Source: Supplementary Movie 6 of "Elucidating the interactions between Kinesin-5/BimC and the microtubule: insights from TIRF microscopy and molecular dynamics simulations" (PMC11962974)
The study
The authors combine single-molecule TIRF microscopy with molecular dynamics simulations to examine how BimC, a kinesin-5 motor from the fungus Aspergillus nidulans, interacts with microtubules in buffers of different salt concentration.

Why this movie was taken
It is one of a series at 0, 50, 75 and 150 mM KCl; this one is 150 mM, chosen as a typical intracellular ionic strength. There are no cells: purified BimC(Δ1–70)-GFP, lacking the first 70 residues, is in motility buffer with 1 mM ATP over taxol-stabilised microtubules fixed to a coverslip. Top panel: microtubule channel (HiLyte 647 tubulin, red), polarity-marked so that the plus end is brighter; a white arrowhead points at the bright end. Middle: BimC(Δ1–70)-GFP channel (green). Bottom: overlay. One frame per second, 100 ms exposure, 5 min in total; the clock is min:sec. Scale bar 5 µm.

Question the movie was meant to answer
How does BimC(Δ1–70)-GFP behave with respect to the microtubule at 150 mM KCl?

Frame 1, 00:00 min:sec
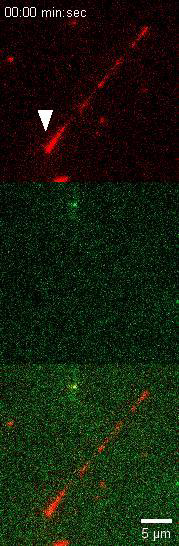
The system is a single-motor track assay. BimC is a kinesin-5, a family whose members typically form four-headed bipolar tetramers that hydrolyse ATP to step along microtubules and, by crosslinking antiparallel ones, slide spindle poles apart. Several fungal kinesin-5s can move toward either end, with ionic strength among the known switches (PMC8232732), which is why the track carries a polarity mark. Basic motor surfaces also attract the acidic tubulin tails, and salt screens that attraction. This construct lacks the N-terminal 70 residues, which may normally add microtubule contacts, so the experiment asks whether the rest of the motor can bind, and in which direction it moves if so, at 150 mM KCl.

At the start, the immobilised microtubule is about 26 µm long, with its densely labelled plus end under the arrowhead and its patchy, dimmer lattice running to the minus end. BimC(Δ1–70)-GFP shows no detectable accumulation on the lattice or at either end. The two clear GFP spots both lie off this microtubule: one coincides with a faint tubulin speck, and one, at the edge of the field, has no tubulin under it. Both are probably protein stuck to the glass. Weak binding is one explanation for the bare track, but a low motor concentration or visits too brief for a 100 ms exposure would look the same in one frame, so direction and motility remain open.

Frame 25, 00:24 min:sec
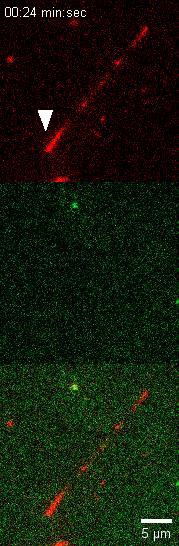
The truncated motor still forms no lasting attachment to the microtubule. In none of the one-second frames over these 24 s does a BimC(Δ1–70)-GFP spot stand out on the lattice, and none builds up at the plus or minus end. Vertebrate kinesin-5s are slow, tens of nanometres per second, but in the 0 mM KCl movie of this series the same construct runs toward the minus end at roughly 0.2–0.4 µm/s. A motor engaged through this interval should therefore have lingered as a spot and travelled several micrometres. Its absence makes long, processive runs here unlikely, but encounters shorter than a second could still be missed.

The off-track GFP spot stays in place throughout, which strengthens the reading that it is immobilised protein. Fainter GFP specks also sit on bare glass several micrometres from the microtubule, so protein much dimmer than the bright spot can be detected. The taxol-stabilised microtubule keeps its length and position, and its patchy lattice signal only flickers. Low motor concentration remains an alternative to salt-weakened binding.

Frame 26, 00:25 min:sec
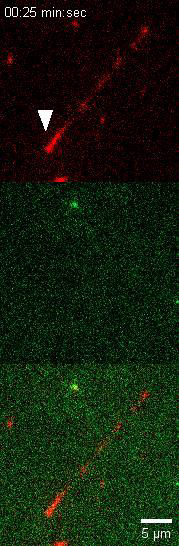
BimC(Δ1–70)-GFP and the microtubule show no visible change in their interaction over this second: no GFP spot appears on the lattice or at either end. The mid-lattice stretch that looks mixed in the overlay has no matching spot in the motor channel, so it is dim tubulin over GFP background rather than a bound motor.

One second is too short to test motility. Even at the 0.2–0.4 µm/s this construct reaches without added KCl, a motor would advance about the width of its own blurred spot or less. The interval can only test for binding, and a single further empty frame adds little to the case for weak attachment at 150 mM KCl.

Both immobile GFP spots persist away from this microtubule. GFP therefore remains detectable, but whether salt-weakened affinity or scarce motor leaves the track bare is still unresolved.

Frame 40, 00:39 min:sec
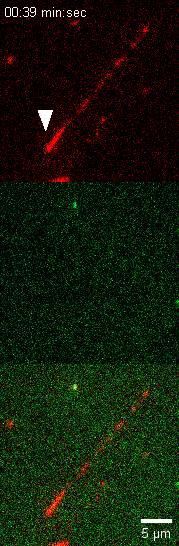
BimC(Δ1–70)-GFP still makes no lasting contact with the microtubule. Over these 14 s no motor spot appears on the lattice in any one-second frame, and neither end gains GFP. At the speed this construct shows in the series' 0 mM KCl movie, a bound motor would have run some 3–6 µm, so the bare track argues against sustained binding as well as processive stepping. With 1 mM ATP supplied, lack of fuel is an unlikely cause. Loss of the N-terminal residues alone cannot explain it either, because the same truncated motor binds and runs without added KCl. More probably, salt at 150 mM KCl screens the motor's attraction to the tubulin tails, but this movie alone cannot separate that from scarce motor.

The off-track GFP spot stays fixed but looks dimmer in the last frame. That could be flicker or early bleaching, and one frame is not enough to call it loss of protein. The taxol-stabilised microtubule neither shortens nor shifts, so its patchy signal reflects uneven, noisy labelling.

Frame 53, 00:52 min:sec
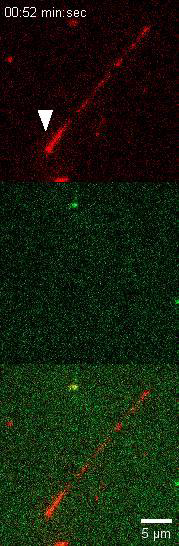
BimC(Δ1–70)-GFP and the microtubule still show no lasting interaction: over these 13 s no motor spot appears on the lattice and neither end gains GFP. With nearly a minute of bare track about 26 µm long, attachments lasting more than a few seconds must be rare here, at most a few per microtubule per minute. That fits a motor whose hold on tubulin is too weak at 150 mM KCl, but it constrains landing rate and dwell time together, so scarce active motor or sub-second contacts would look the same. With nothing bound, stepping direction cannot be tested.

The off-track GFP spot is clear again and has not moved, so its dimming at 00:39 was flicker rather than bleaching or loss of protein. It still coincides with a tubulin speck, so some motor may be held on a surface-bound tubulin fragment or aggregate, though this says nothing about normal lattice binding.

A separate tubulin speck several micrometres beside the plus-end half loses about half its signal near 00:47 while staying in place. Bleaching of part of its dye or partial loosening from the glass could each do this, and with no detectable GFP on it nothing points to the motor.

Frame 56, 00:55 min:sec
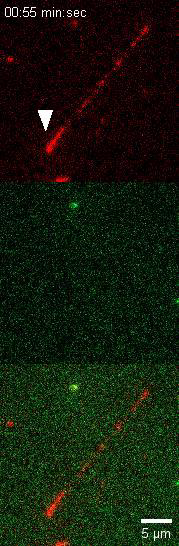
BimC(Δ1–70)-GFP and the microtubule show no visible change in their relationship: in none of the consecutive one-second frames does a motor spot appear on the lattice or at either end. At the 0.2–0.4 µm/s this construct reaches without added KCl, three seconds would carry a bound motor about a micrometre, enough to resolve, so the interval gives a brief test of motility as well as binding and finds neither.

The motor also leaves no faint GFP line along the microtubule. Some kinesin-5s, such as Xenopus Eg5 on single microtubules, diffuse along the lattice (PMC8232732), and a dense population doing so would raise GFP along the track even without distinct spots. Averaged over the minute so far, GFP on the track does not exceed the background beside it, which argues against substantial weak, diffusive occupancy here, although a few fast-moving motors could be lost in the background. This fits salt-weakened attraction at 150 mM KCl, but scarce active motor remains possible.

The tubulin patches keep their positions while flickering, and the off-track GFP spot stays fixed, so neither reports motor movement.

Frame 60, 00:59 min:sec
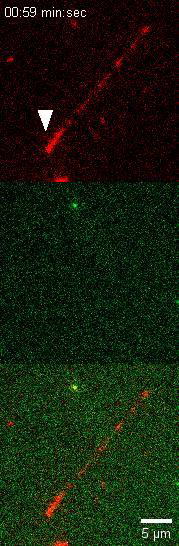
BimC(Δ1–70)-GFP still does not engage the microtubule. Through these four seconds no motor spot appears on the lattice or at either end in any one-second frame, so the first minute closes with no detected landing and no evidence for either stepping direction. The result still fits an affinity too weak at 150 mM KCl, without ruling out scarce active motor or sub-second contacts.

The faint tubulin beside the plus-end half of the microtubule is two specks about 2.5 µm apart, joined by dimmer signal, possibly a short, sparsely labelled fragment. Both keep their positions, so their changing outline between frames is mostly noise in a weak signal rather than movement. They carry no detectable GFP, so nothing suggests that motor is moving them. The main microtubule holds its length and position, and the off-track GFP spot stays fixed with only flicker in its brightness.

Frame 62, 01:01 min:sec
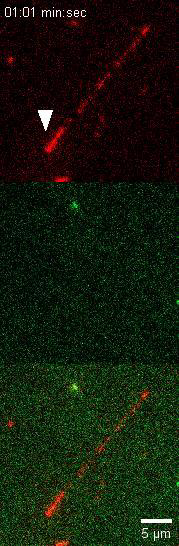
BimC(Δ1–70)-GFP and the microtubule show no visible change in their relationship. No motor spot appears on the lattice or at either end in these consecutive one-second frames, so binding remains undetected and direction untestable. Two more seconds barely tighten the limit on landings. The series supplies a useful comparison: without added KCl the same construct lands often, runs to the minus end and collects there, whereas the 50 and 75 mM tracks, like this one, show no runs. That favours salt-weakened attraction over an inactive protein, although it excludes scarce motor only if the same concentration was used throughout, which these movies do not state.

The microtubule looks interrupted just behind its bright plus-end segment and again farther along, but similar gaps open and fill from frame to frame while both ends stay put. The sparsely labelled lattice is therefore probably continuous, its signal falling in and out of the noise, rather than being severed or losing tubulin. The GFP spots off the track also stay fixed, as expected for immobilised protein.

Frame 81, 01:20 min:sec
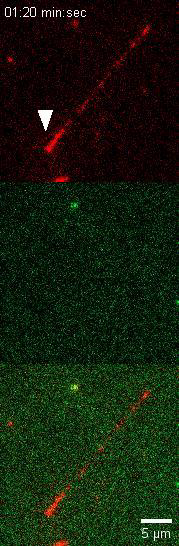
BimC(Δ1–70)-GFP still leaves the microtubule bare: over these 19 s no motor spot appears or shifts along the lattice, and neither end gains GFP. High salt does not stop every fungal kinesin-5: yeast Cin8 at high ionic strength runs toward the minus end at about 100–380 nm/s (PMC4877575), and in the 0 mM KCl movie this construct runs at a similar speed and collects at the minus end. A motor that fast would cover roughly 4–8 µm here if it stayed bound, and repeated arrivals would brighten the minus end. It has not brightened in 80 s, which argues against frequent runs that end in pausing there, though very brief runs that detach could be missed. Salt-weakened binding at 150 mM KCl remains the likeliest reading, with scarce active motor not excluded.

The faint tubulin specks beside the plus-end half flicker in place without GFP, as expected of dimly labelled tubulin fixed to the glass rather than motor-driven cargo. The off-track GFP spot remains fixed.

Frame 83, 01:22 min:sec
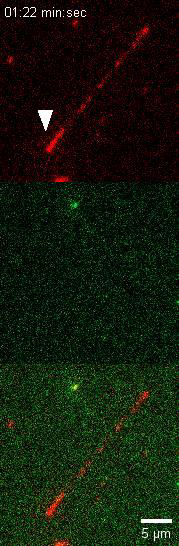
BimC(Δ1–70)-GFP and the microtubule show no visible change in their relationship over these two seconds: no motor spot appears on the lattice or at either end in any one-second frame. The minus end takes on a mixed signal in the overlay at 01:21 and strong tubulin signal a second later, but the motor channel shows no GFP spot there, so this is flicker in sparse tubulin label rather than a motor arriving and leaving.

Other tubulin in the field is equally bare. Neither the separate speck beyond the plus-end side nor the bright piece at the field edge, perhaps part of another microtubule, carries detectable GFP. Only one speck coincides with the immobile GFP spot, so that spot is probably a local aggregate or chance co-adsorption rather than a sign that this motor generally holds tubulin at 150 mM KCl. Weak binding and scarce active motor remain unseparated.

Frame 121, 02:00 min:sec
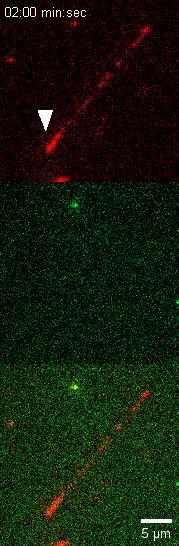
BimC(Δ1–70)-GFP still does not settle on the microtubule. In none of the one-second frames across these 38 s does a motor spot appear on the lattice, and neither end gains GFP. At the 0.2–0.4 µm/s this construct reaches without added KCl, a motor that stayed bound would have covered roughly 8–15 µm, a third or more of the track, so sustained runs remain undetected at two minutes, and only contacts shorter than about a second could fall between exposures.

Two further explanations look weak. Bleaching is unlikely to hide the motor, because the immobilised off-track GFP remains visible and motors arriving from solution would be largely unbleached. Exhausted ATP is also a poor fit: spent ATP would leave ADP, in which kinesin heads generally bind weakly, but the track was already bare in the first frame. Salt-weakened binding at 150 mM KCl is still favoured, with scarce active motor the main alternative.

The taxol-stabilised microtubule keeps both ends in place, and its tubulin patches merely flicker.

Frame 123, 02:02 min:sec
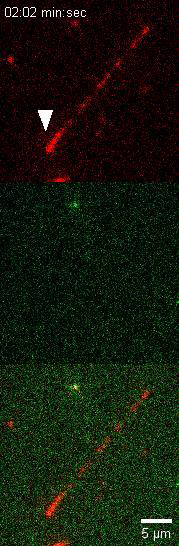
BimC(Δ1–70)-GFP and the microtubule show no visible change in their relationship: no motor spot appears on the lattice or at either end in these consecutive one-second frames. Binding therefore remains undetected at 150 mM KCl, and direction untestable; two seconds adds almost nothing to the limit on landings.

The immobile GFP spot at the field edge looks dimmer at 02:02, while the off-track one dips only within its usual flicker. The motor-channel background is also darker in that frame, so a brief change in illumination or focus is likelier than protein leaving the glass, and a single motor would be slightly harder to detect there.

A faint tubulin speck beside the minus-end half shows at 02:01 and 02:02 without detectable GFP. It is probably another small fragment near the surface, so nothing suggests a motor is holding or carrying it. Salt-weakened binding and scarce active motor remain unseparated.

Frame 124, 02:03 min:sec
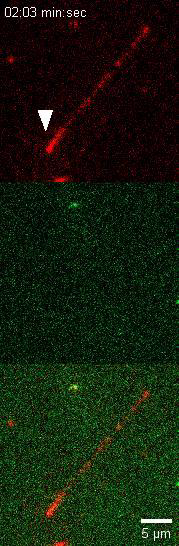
BimC(Δ1–70)-GFP and the microtubule show no visible change in their relationship over this second: no motor spot appears on the lattice or at either end, so binding at 150 mM KCl remains undetected and direction untestable. Several mid-lattice patches look more mixed in the overlay at 02:03, but the motor channel has no matching spots. Dim tubulin over a slightly brighter GFP background therefore explains them better than several motors landing at once.

The immobile GFP at the field edge is bright again in the same place, so its dimming at 02:02 was a passing fluctuation in focus or illumination rather than bleaching or protein leaving the glass. GFP detection has thus recovered while the track stays bare. The dimly labelled lattice also looks more continuous now, which supports the earlier reading that its gaps are label noise rather than breaks.

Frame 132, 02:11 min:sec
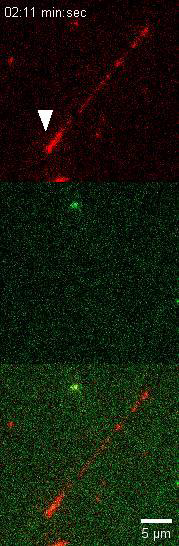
BimC(Δ1–70)-GFP still does not hold on to the microtubule. Over these eight seconds no motor spot appears on the lattice and neither end gains GFP, so binding at 150 mM KCl remains undetected and stepping direction untestable. The off-track GFP spot is visible throughout, so a loss of GFP detection does not explain the bare track. Salt-weakened attraction still fits best, with scarce active motor or sub-second contacts not excluded.

The lattice patches that looked mixed at 02:03 return as mainly tubulin signal at the same sites with no GFP counterpart, which supports reading them as fixed clusters of labelled tubulin rather than landed motors. The faint tubulin beside the plus-end half also stays at its site, hovering near the noise and again without detectable GFP. It is therefore better read as dim, surface-bound tubulin than as cargo being carried along the track.

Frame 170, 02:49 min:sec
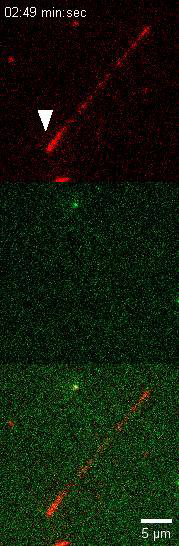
BimC(Δ1–70)-GFP still does not accumulate on the microtubule: in none of the one-second frames across these 38 s does a motor spot appear on the lattice, and neither end gains GFP. A bound motor at the speed seen without added KCl would have shown in frame after frame, displaced by many micrometres in all, so only contacts shorter than about a second could escape. If this construct still assembles into tetramers, which the movie cannot show, even several heads together do not give it a lasting hold at 150 mM KCl. Salt-weakened attraction remains favoured over scarce active motor. The truncation alone does not abolish binding, since this same construct runs at 0 mM KCl, but whether the missing N-terminus makes it more salt-sensitive would need the full-length motor in the same buffer.

The off-track GFP spot stays fixed, and its smaller look in some frames is flicker with little lasting change in brightness. The tubulin speck beside the minus-end half recurs in place without GFP, consistent with a surface-bound fragment.

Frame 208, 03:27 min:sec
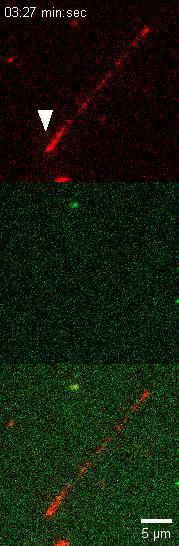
BimC(Δ1–70)-GFP still leaves the microtubule without a resolvable motor: in none of the one-second frames across these 38 s does a spot appear on the lattice, and neither end gains GFP. The long record now limits another possibility. A motor that landed rarely but held tightly would build up with time as discrete spots, and after almost three and a half minutes none is present. Slow landing followed by stable attachment is therefore unlikely unless active motor is very scarce. A low landing rate, short dwell, or both at 150 mM KCl fits better, with sub-second contacts still possible and direction still untestable.

The off-track GFP spot remains fixed and clear at 03:27, but averaged over this interval it and the field-edge spot are each about 12% dimmer than in the first minute. Gradual bleaching or slow defocus probably underlies this, beneath larger flicker from frame to frame, and it is too small to hide a newly landed motor. The tubulin specks beside the microtubule flicker at the same sites without GFP, as expected of surface-bound fragments.

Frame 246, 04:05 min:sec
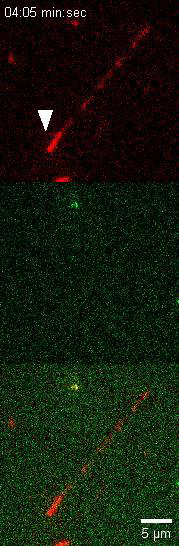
BimC(Δ1–70)-GFP still does not take hold of the microtubule: in none of the one-second frames across these 38 s does a motor spot appear on the lattice, and neither end gains GFP. At just over four minutes, sustained binding at 150 mM KCl remains undetected and direction untestable, while contacts shorter than about a second could be missed.

The polarity mark also offers an internal check. Dye coupled to tubulin could in principle hinder motor docking, but the sparsely labelled lattice has no more motor spots than the densely labelled plus-end segment, so dye interference is an unlikely cause. Salt-weakened attraction remains favoured over scarce active motor.

The sparse lattice and minus end look fainter at 04:05, but both ends stay in place, so focus, noise or dye bleaching is likelier than tubulin loss from this taxol-stabilised polymer. The off-track GFP spot remains fixed and detectable, though weaker in the last frame.

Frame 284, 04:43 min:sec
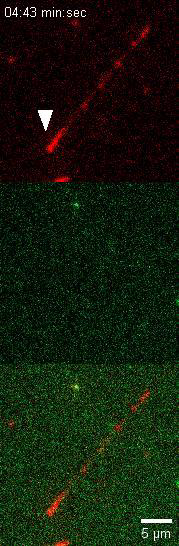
BimC(Δ1–70)-GFP still does not take visible hold of the microtubule: in none of the one-second frames across these 38 s does a motor spot appear on the lattice, and neither end gains a spot. Only averaging tens of frames reveals a faint GFP excess along the track, about 5% above the background beside it and absent in the first minute. It could be many visits too brief or dim to resolve, a few weakly stuck molecules, or an imaging offset, and it shows no movement or direction. The mid-lattice stretch that looks mixed in the overlay at 04:43 has no matching GFP spot, so it is not a landing.

An almost empty track here would not mean that the motor is inactive in a cell at similar ionic strength. There, the intact N-terminus, crowding, phosphorylation or simultaneous grip on two microtubules could probably strengthen attachment, and this single-track assay lacks all of these.

The minus end and sparse lattice are clearer again with unchanged ends, so the sharp dip at 04:05 was fluctuation. The minus end nevertheless averages about a quarter dimmer than in the first minute, so slow dye bleaching or defocus is probably also at work. The off-track GFP spot stays fixed and detectable, though small at 04:43.

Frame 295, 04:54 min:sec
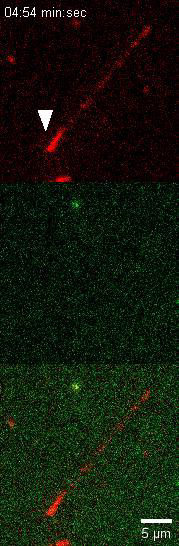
BimC(Δ1–70)-GFP and the microtubule show no visible change in their relationship. In consecutive one-second frames no motor spot appears on the lattice and neither end gains a spot, so no resolvable contact lasting more than a second or so occurred here, though sub-second visits remain possible.

If the motor does touch the track, a plausible reason it does not stay lies in its ATP cycle. Kinesin heads generally bind weakly with ADP, when electrostatic contacts help keep the motor nearby, and 150 mM KCl would probably let it escape then. This movie cannot show that step or exclude scarce active motor.

Mid-lattice patches look mixed again at 04:52 without matching GFP spots, so they are dim tubulin over background. The off-track GFP spot stays fixed and is clearer at 04:54, so its smaller look at 04:43 was mainly fluctuation.

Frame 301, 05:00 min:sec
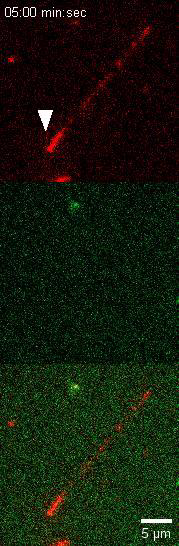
BimC(Δ1–70)-GFP ends the five-minute record as it began, without a resolvable attachment to the microtubule. In one-second steps from 04:54 to 05:00, no motor spot persists or advances on the lattice and neither end gains a spot, while the off-track GFP spot and the one at the field edge remain detectable. The answer at 150 mM KCl is therefore no observed sustained binding, which leaves direction and speed unmeasured. Because the same construct runs to the minus end at 0 mM KCl and no runs appear at 50 or 75 mM, salt screening of the motor's attraction to tubulin is probably the main cause, but scarce active motor is excluded only if the motor concentration was matched across the series.

The tubulin patches flicker at fixed sites and both microtubule ends hold their position, so a stable track was available throughout.

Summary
BimC is a kinesin-5, a family whose members typically form tetramers that step along microtubules using ATP and slide antiparallel microtubules apart in the spindle. Known kinesin-5s hold the track through their heads, helped by attraction between basic motor surfaces and acidic tubulin tails, which salt screens. Here BimC(Δ1–70)-GFP was offered a fixed, polarity-marked microtubule about 26 µm long at 150 mM KCl.

The track was bare of resolvable motor at 00:00 and stayed so. In none of the 301 one-second frames did a BimC(Δ1–70)-GFP spot stand out on the lattice or at either end, and none advanced. The same search finds motor on the track in nearly every frame of the 0 mM KCl movie, where the construct runs to the minus end at roughly 0.2–0.4 µm/s and collects there. Only long averaging shows a faint GFP excess along the track, absent in the first minute and about 5% above background in the last. Two immobile GFP spots off the track stayed detectable, fading by a quarter to a third, so GFP imaging worked. The taxol-stabilised microtubule kept both ends throughout. Salt-weakened attachment is the likeliest cause.

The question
At 150 mM KCl, BimC(Δ1–70)-GFP shows no detectable sustained binding to the microtubule and no motility. The movie answers clearly on sustained binding, because no motor spot appears on the lattice or at the ends in any frame from 00:00 to 05:00. It answers only partly overall. Visits shorter than about a second could fall between the 100 ms exposures, and direction and speed are unmeasured because nothing resolvable bound. The series supports salt as the cause: the construct runs at 0 mM, and no runs appear at 50, 75 or 150 mM. That comparison also shows that truncation alone does not abolish binding. Scarce active motor is excluded only if its concentration was matched across the movies, and whether the missing N-terminus raises salt sensitivity needs full-length motor.

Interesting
First, one GFP spot sits on a small tubulin speck for five minutes while the long lattice stays bare. It could be an aggregate adsorbed to glass, or motor gripping abnormal tubulin more tightly than the lattice. I favour aggregation, since the spot at the field edge has no tubulin under it and the other tubulin specks carry no clear GFP; confidence in tight binding is low. Counting bleaching steps, and testing GFP alone and tubulin-free coverslips, would help decide.

Second, the ends are as empty as the lattice. At 0 mM this construct collects at the minus end, but here neither end gains a spot, so salt probably removes lattice and end binding together without exposing a salt-resistant end site. Confidence is moderate, given one microtubule. Many microtubules, more motor and stepwise KCl would test it.

Third, the faint averaged GFP excess along the track late in the movie may be sparse, unresolved visits, slow nonspecific sticking or an imaging offset. No comparable excess appears along the 75 mM track, although its display scaling differs. Confidence that it is motor binding is low; a motor-free control and faster imaging would test it.

